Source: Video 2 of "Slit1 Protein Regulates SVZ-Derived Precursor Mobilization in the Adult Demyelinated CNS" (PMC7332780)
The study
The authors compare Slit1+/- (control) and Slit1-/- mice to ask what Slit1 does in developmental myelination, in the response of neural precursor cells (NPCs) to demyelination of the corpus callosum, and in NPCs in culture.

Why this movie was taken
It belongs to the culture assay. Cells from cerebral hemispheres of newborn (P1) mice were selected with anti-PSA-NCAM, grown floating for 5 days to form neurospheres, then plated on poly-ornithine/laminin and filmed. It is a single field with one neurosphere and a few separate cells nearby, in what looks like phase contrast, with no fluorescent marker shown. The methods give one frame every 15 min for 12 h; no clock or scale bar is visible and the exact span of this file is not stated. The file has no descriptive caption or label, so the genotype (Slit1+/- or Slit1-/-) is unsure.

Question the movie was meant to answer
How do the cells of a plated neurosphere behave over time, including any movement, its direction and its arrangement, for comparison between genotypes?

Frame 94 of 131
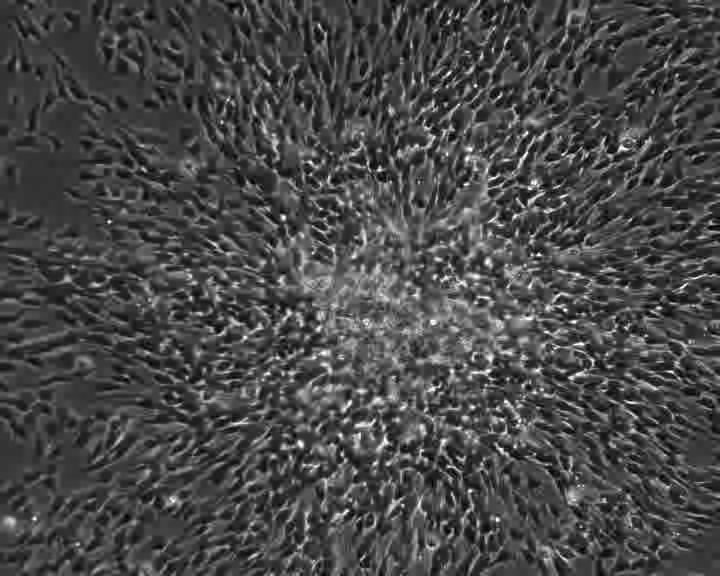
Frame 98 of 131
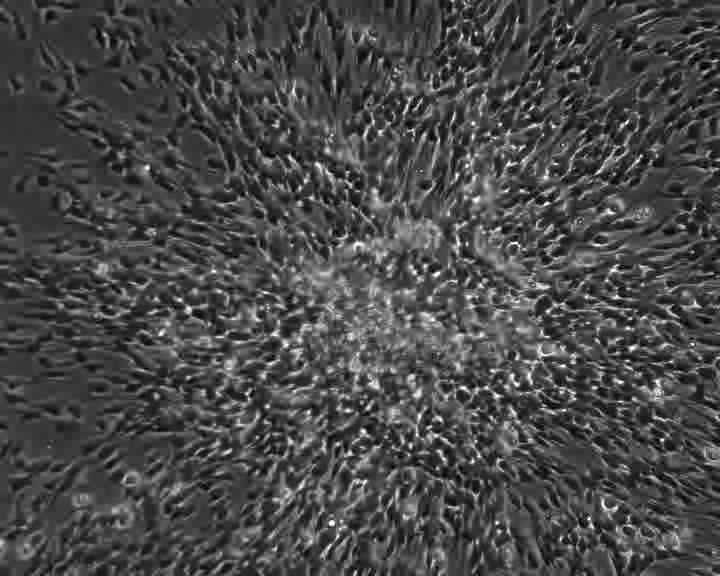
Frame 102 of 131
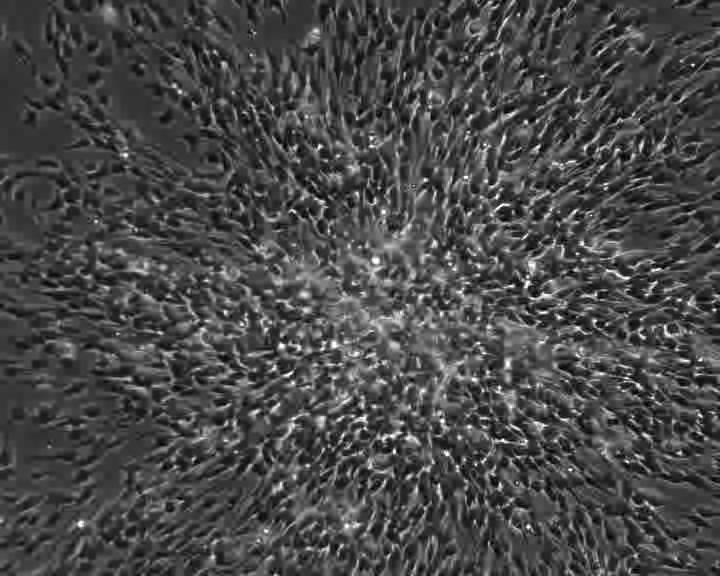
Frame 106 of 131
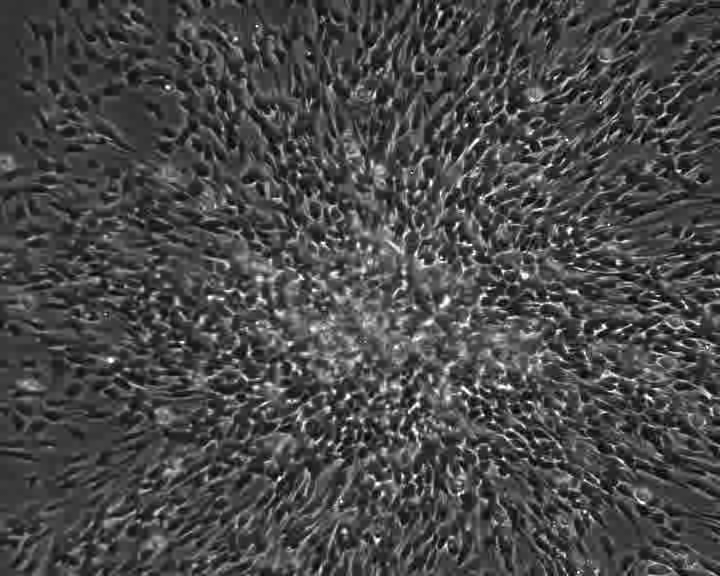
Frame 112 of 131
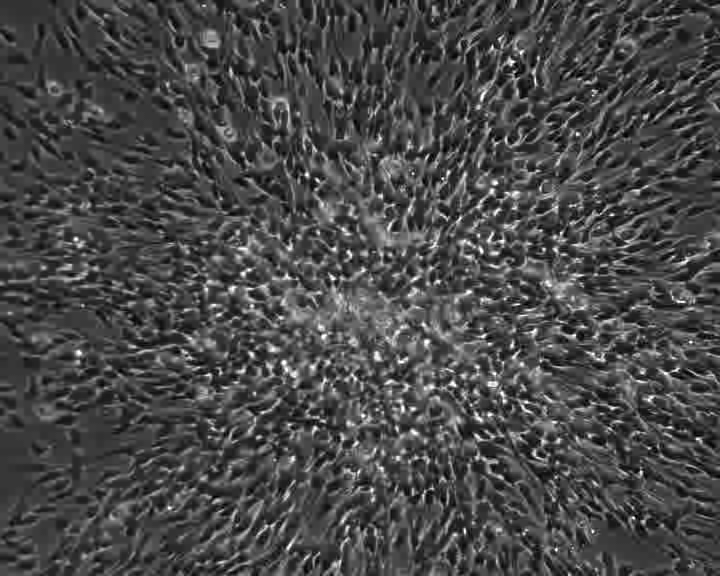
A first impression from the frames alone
The unaligned centre persists and seems to extend outward as the pile flattens. Seen: by frames 94-96 a fan of slender radial cells converges on the margin of the haze. By frames 106-129 the haze has mostly gone, but a broad carpet of short, differently oriented cells remains, and at frame 129 it reaches into the zone where fan cells had pointed outward. If piling alone blocked polarity, the disordered zone should shrink as the pile thins. Inference: the array may act as an aster with a disordered core, where dense cells pushed from all sides have no preferred axis. Alternatively, the last cells to settle may be a different, less motile or differentiating type. Alignment varies between neighbouring pictures and focus changes, so the outward extension is less certain than the persistence.

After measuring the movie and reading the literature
Spread-out neurosphere keeps a centre without visible direction
As a ball of brain precursor cells flattens on a dish, outer cells line up like the spokes of a wheel while the area where the ball sat shows no direction in late pictures, though blur and leftover cells on top could still be hiding some order there.

What cannot be settled comes first: no focus series, nuclei or stains exist for this file, so the cause of the directionless centre is untested. One control also came out partly against a real loss of order.

A neurosphere placed on laminin flattens as its precursor cells crawl away, and the emigrants form a wheel of outward-pointing cells. The first reader noted that the hub stayed without direction as the pile thinned, and seemed to spread into the spokes. The first half holds as something seen; the second does not hold in the frames named.

In 19 of 19 distinct late pictures the hub was less aligned with the radius than the outer zone, and in 18 of 19 its score was below 0.1. Alignment rises smoothly outward to 0.46 at 260 px, while hub brightness fell from 122 to 93. A measure that assumes no radial pattern also finds near-isotropic texture there.

Could haze hide spokes? Aligned outer patches moved into the hub stayed detectable under blur alone or overlaid early-core texture alone (0.17-0.24). Both together, at full strength, left 0.08, hardly above the real hub. That overlay is harsher than the late haze should be, but masking is a serious rival, about 40%.

After frame 93 there is no trend inside 150 px, and beyond 200 px alignment improves. The upper fan kept its alignment except for a dip in the last two pictures. Order at 150-200 px was lost earlier: all 13 pictures of frames 66-92 lie below the minimum of 11 earlier ones. A second sphere, Video 1, has the same low-order hub in 37 of 37 pictures; there, order just around the hub did decline with time. So growth of the hub is absent here but not ruled out in general, and two spheres allow no genotype reading.

'Differently oriented' is too strong. In the hub I see short, round or unresolved bodies; outside they are long and thin. The account I favour, at about 45%, is inferred: crowded, overlapping or tilted cells lack a long axis in the plane. I measured no crowding gradient. A frustrated aster core or a late-settling cell type remain possible.

The source paper speaks of radial chain-like migration and measures escaping cells, not the core; its supplementary figures are in vivo. The nearest pattern in print is the isotropic interior with radial edge of confined fibroblasts, with crowding known to spoil alignment around imposed asters. What is left is a neural, unconfined example of a known kind, of modest interest.

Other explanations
1. Blur, a leftover second layer and compression together hide radial cells. About 40%. For: blur 2 px plus full early-core texture brings transplanted spokes to 0.08, with sharpness 0.87 like the late core's mean of 0.87-0.90; blocky pictures. Against: either factor alone leaves S at 0.17-0.24, blur 3 px 0.18; the overlay came from frame 31, when the pile was far brighter than late; late core contrast is not lower than outside.
2. Aster with a mechanically disordered core of elongated cells pushed from all sides. About 10%. For: hub-and-spoke geometry; S falls with time around the hub in Video 1. Against: no elongated misaligned cells resolved, no extension after frame 93 here. Forces and flows not measured.
3. A different, less motile or differentiating cell type settles last. About 5%. For: picture-to-picture correlation slightly higher in the core (0.18 vs 0.09-0.13). Against: small, and leftover haze would do the same; the paper reports 90-94% PSA-NCAM+ and no GFAP+ or NeuN+ cells, not by radius.
4. Pure geometry near the centre: excluded as sole cause, since synthetic and transplanted asters keep S well above zero from r 25 px.

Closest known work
Nearest: PMC8478414 (opened): confined rat fibroblast monolayers with isotropically oriented inner cells and radial boundary cells, becoming compact with time. Same: isotropic inside, radial outside. Differs: fixed boundary, low motility, no pile, other cell type. Left as new: only that the pattern is measured around a freely spreading neural precursor sphere (2 spheres).
PMC10372565 (opened): fibroblasts on ridges imposing +1 defects; alignment worsens at high density as cells become less elongated, and core cells can be isotropic. Differs in imposed pattern. It cites earlier work on neural progenitors gathering at positive defects (not opened).
PMC10610048 (opened): neurospheres disaggregate with radial outgrowth, cores removed before analysis; no core orientation.
PMC4779939 (opened): neurosphere spreading by area only.
PMC4659780 (opened): precursor migration in a stripe assay; nothing found on core order.
PMC12247727 (abstract only): nematic order and defects in glioma.

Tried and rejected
Extension after frame 94 in this movie: no trend; but present around the core of Video 1. Invasion of the fan: not seen, apart from a dip in the last two pictures. Remaining brightness as local cause late: nearly no correlation. Excluding masking: failed, since combined blur and overlay nearly reproduces the core. Core size as a memory of the sphere's size: dropped, because the core has no sharp edge. Picture-to-picture correlation as motility test: too weak. Dark-spot density: flat, not specific. Genotype comparison: not valid with one sphere each.

